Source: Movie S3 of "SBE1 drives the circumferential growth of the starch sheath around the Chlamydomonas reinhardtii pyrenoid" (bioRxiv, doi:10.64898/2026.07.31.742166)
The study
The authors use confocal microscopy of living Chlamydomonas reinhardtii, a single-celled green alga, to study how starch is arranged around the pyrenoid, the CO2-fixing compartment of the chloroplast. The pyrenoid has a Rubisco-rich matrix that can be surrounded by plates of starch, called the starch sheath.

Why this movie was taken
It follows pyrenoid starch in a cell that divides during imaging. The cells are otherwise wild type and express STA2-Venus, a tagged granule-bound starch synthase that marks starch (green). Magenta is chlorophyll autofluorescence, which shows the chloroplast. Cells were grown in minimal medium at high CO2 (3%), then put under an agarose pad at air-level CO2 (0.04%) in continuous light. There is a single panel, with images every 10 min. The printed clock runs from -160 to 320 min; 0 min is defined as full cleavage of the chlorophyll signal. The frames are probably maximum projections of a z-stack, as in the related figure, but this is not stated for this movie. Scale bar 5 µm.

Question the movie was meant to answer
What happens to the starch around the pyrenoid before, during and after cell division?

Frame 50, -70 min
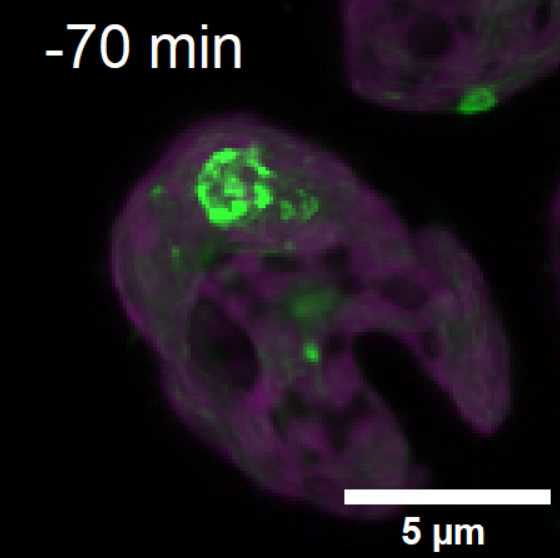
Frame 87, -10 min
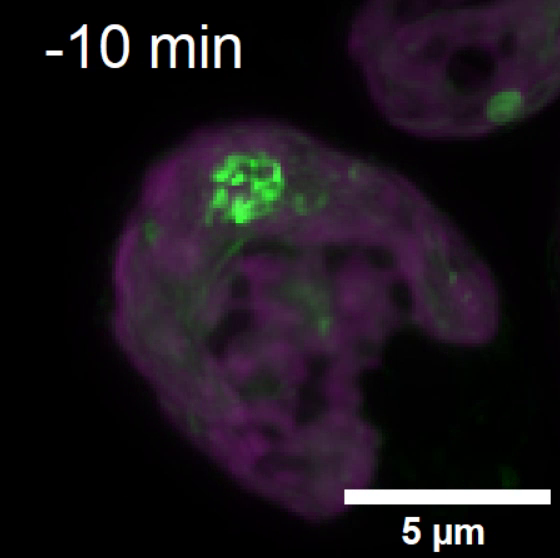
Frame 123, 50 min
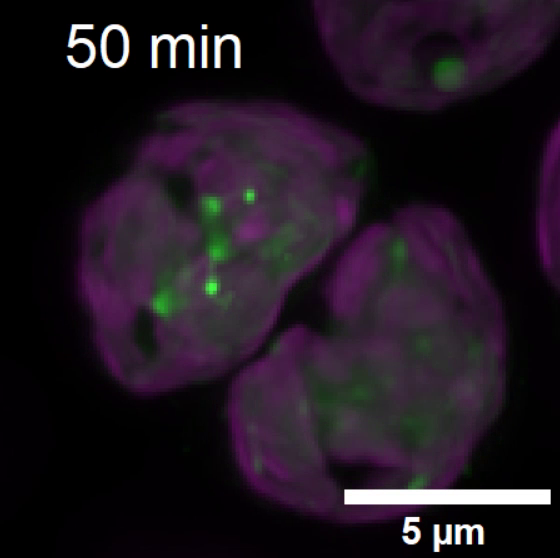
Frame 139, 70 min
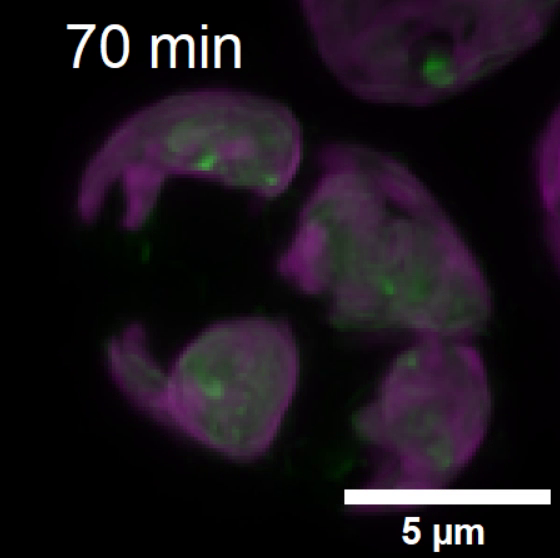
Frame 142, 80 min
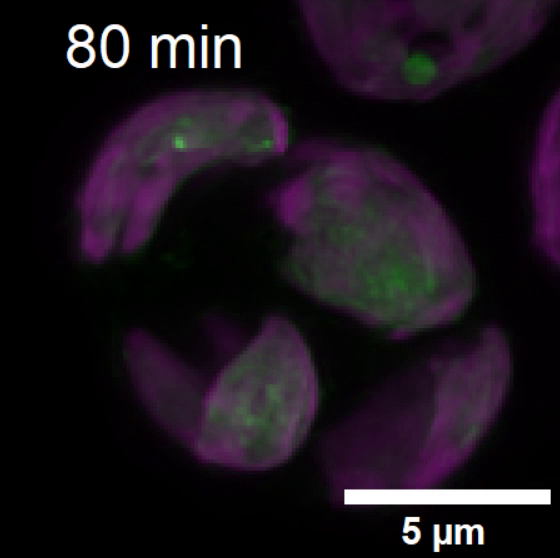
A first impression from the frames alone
The sheath comes apart as whole pieces first, and the starch signal is lost afterwards. Seen: one nearly full-sized STA2-Venus shell at -20 min, a patchy rim at -10 min, separate bright blocks at 0 min, and blocks spread over about twice the old sheath width by 10-30 min while several are still bright. Dimming and loss come mainly after this. Established elsewhere: the Rubisco matrix dissolves before chloroplast division. Inference: plates may be held in place by the matrix or its tethers and be released when that surface goes, so disassembly would be mechanical before it is enzymatic. Rubisco is unlabelled here.

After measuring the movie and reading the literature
Starch shell scatters at division, then mostly fades
In this dividing alga the starch shell around the CO2-fixing compartment breaks into bright blocks that scatter while at least three quarters of the measured signal remains, and most of the rest then fades within an hour; the break-up and its suspected causes are already in the paper, and one of the four divisions measured across the movies shows the opposite order.

The pyrenoid's starch sheath must be shared or taken apart when the chloroplast divides. The first reader proposed that it comes apart as whole pieces, that signal is lost only afterwards, and that release from the Rubisco matrix is the cause. The cause cannot be tested here: Rubisco is not labelled and there is no second starch marker.

The order holds in this cell in a weaker form. The sheath is about 2.1 um wide at -20 min, opens at 0 min, and by 10 min covers 3.5 um as about eight bright blocks. How much signal is lost by then depends on the method: +7% with a sheath region, but -23% with a fixed threshold, and the brightest pixels are clipped. A quarter to a third could already be gone, since scattering alone should raise a projected signal slightly. Most loss follows: about 88-92% of the 10 min signal disappears by 60 min, starting by 20 min. The same sheath lost only about 15% over 80 min before division, so bleaching alone is unlikely.

Across movies, plates separated with most signal still present in 3 of 4 measured divisions: this one and two in S2. In S2's upper cell signal hardly changed, and the plates are then kept. S2's lower cell had lost about a quarter over the previous 90 min and later fades, although its plates approach the edge of the measured area. The fourth, in S7, goes the other way: its ring loses about two thirds of its signal at constant radius before opening, with surrounding cells down 23%. So 'pieces first, loss later' is not a rule, and rapid loss after separation is clear in one cell only.

Why plates release is inferred. The matrix typically dissolves before chloroplast division, which fits. Furrow forces also fit S3, where separation coincides with cleavage, and S2's lower cell, but fit S2's upper cell less well, since it loosens about an hour earlier. Limited digestion is not excluded.

The source paper already states that plates are disrupted before cleavage, shows it in Fig. 2 and names matrix dissolution and furrow force as candidates. I did not find the fading of the inherited plates in S3 in the passages read; the paper instead says plates are reused and cites this movie with S2. That leaves a modest, one-cell-per-outcome qualification, not a new mechanism. A direct test is STA2 with a matrix label in wild type and key1: matrix-dependent release predicts that key1 plates stay grouped through cleavage.

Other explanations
1. Furrow or cell-shape forces separate the plates (about 0.25 as main cause). For: in S3 separation coincides with cleavage to within a frame or so and the furrow passes beside the pyrenoid; in S2 lower plates string out along the bent chloroplast. Against: S2 upper loosens from -60 min, about an hour before cleavage. Not excluded; the paper proposes it too.
2. Limited digestion of links or thin edges frees the plates (about 0.15). For: up to about a third of S3 signal may be lost by 10 min, S2 lower lost 24% first, and the S7 ring becomes gapped as it dims. Against: S2 upper shows little change. Untested.
3. Projection, rotation or focus artefact (under 0.05). Against: two more cells separate in S2, and a non-expanding shell cannot give the width.
4. Later fading is loss of STA2-Venus fluorescence rather than starch (about 0.25). For: no independent starch marker. Against: slow decline before division at the same imaging rate.
5. Later fading is starch degradation, perhaps the continuing stromal loss or tied to the second division near 60 min (about 0.65, inferred).

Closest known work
Nearest: the source preprint 10.64898/2026.07.31.742166 = PMC13484568 (passages opened by DOI). Same: plates separate before cleavage, with matrix dissolution or furrow force proposed. Left as new: only the measured order in S3, the loss of its inherited plates, and the reverse order in one S7 cell.
PMC13086578 (KEY1, passages opened): matrix dissolves before each chloroplast division and re-condenses; key1 condensates fail to dissolve. Differs: no starch sheath during division in the passages found.
PMC13167743 (SAGA1/SAGA2, opened by keyword only; abstract read): tethers localise the sheath; no division passage found.
PMC10823261, PMC10473226, PMC3760859: abstract openings only, not opened.

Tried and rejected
'Signal constant during separation': withdrawn, because fixed-threshold measures give -22 to -23% against +7%. Bleaching as the sole cause of the 10-60 min loss: pre-division decline too slow. Pure projection overlap: simulation gives +9-15%, the opposite sign to the fixed-threshold fall. First S2 box clipped the second daughter; in the redone box the upper cell's width is inflated by distant granules, so only -75 to -30 min of a check is used, and the S2 lower width at -60 and -45 min is inflated by a second object. The first S7 box included stromal granules, so a ring-only measure replaced it. Two other dividing S7 cells were seen but not measured. S6 not scorable.

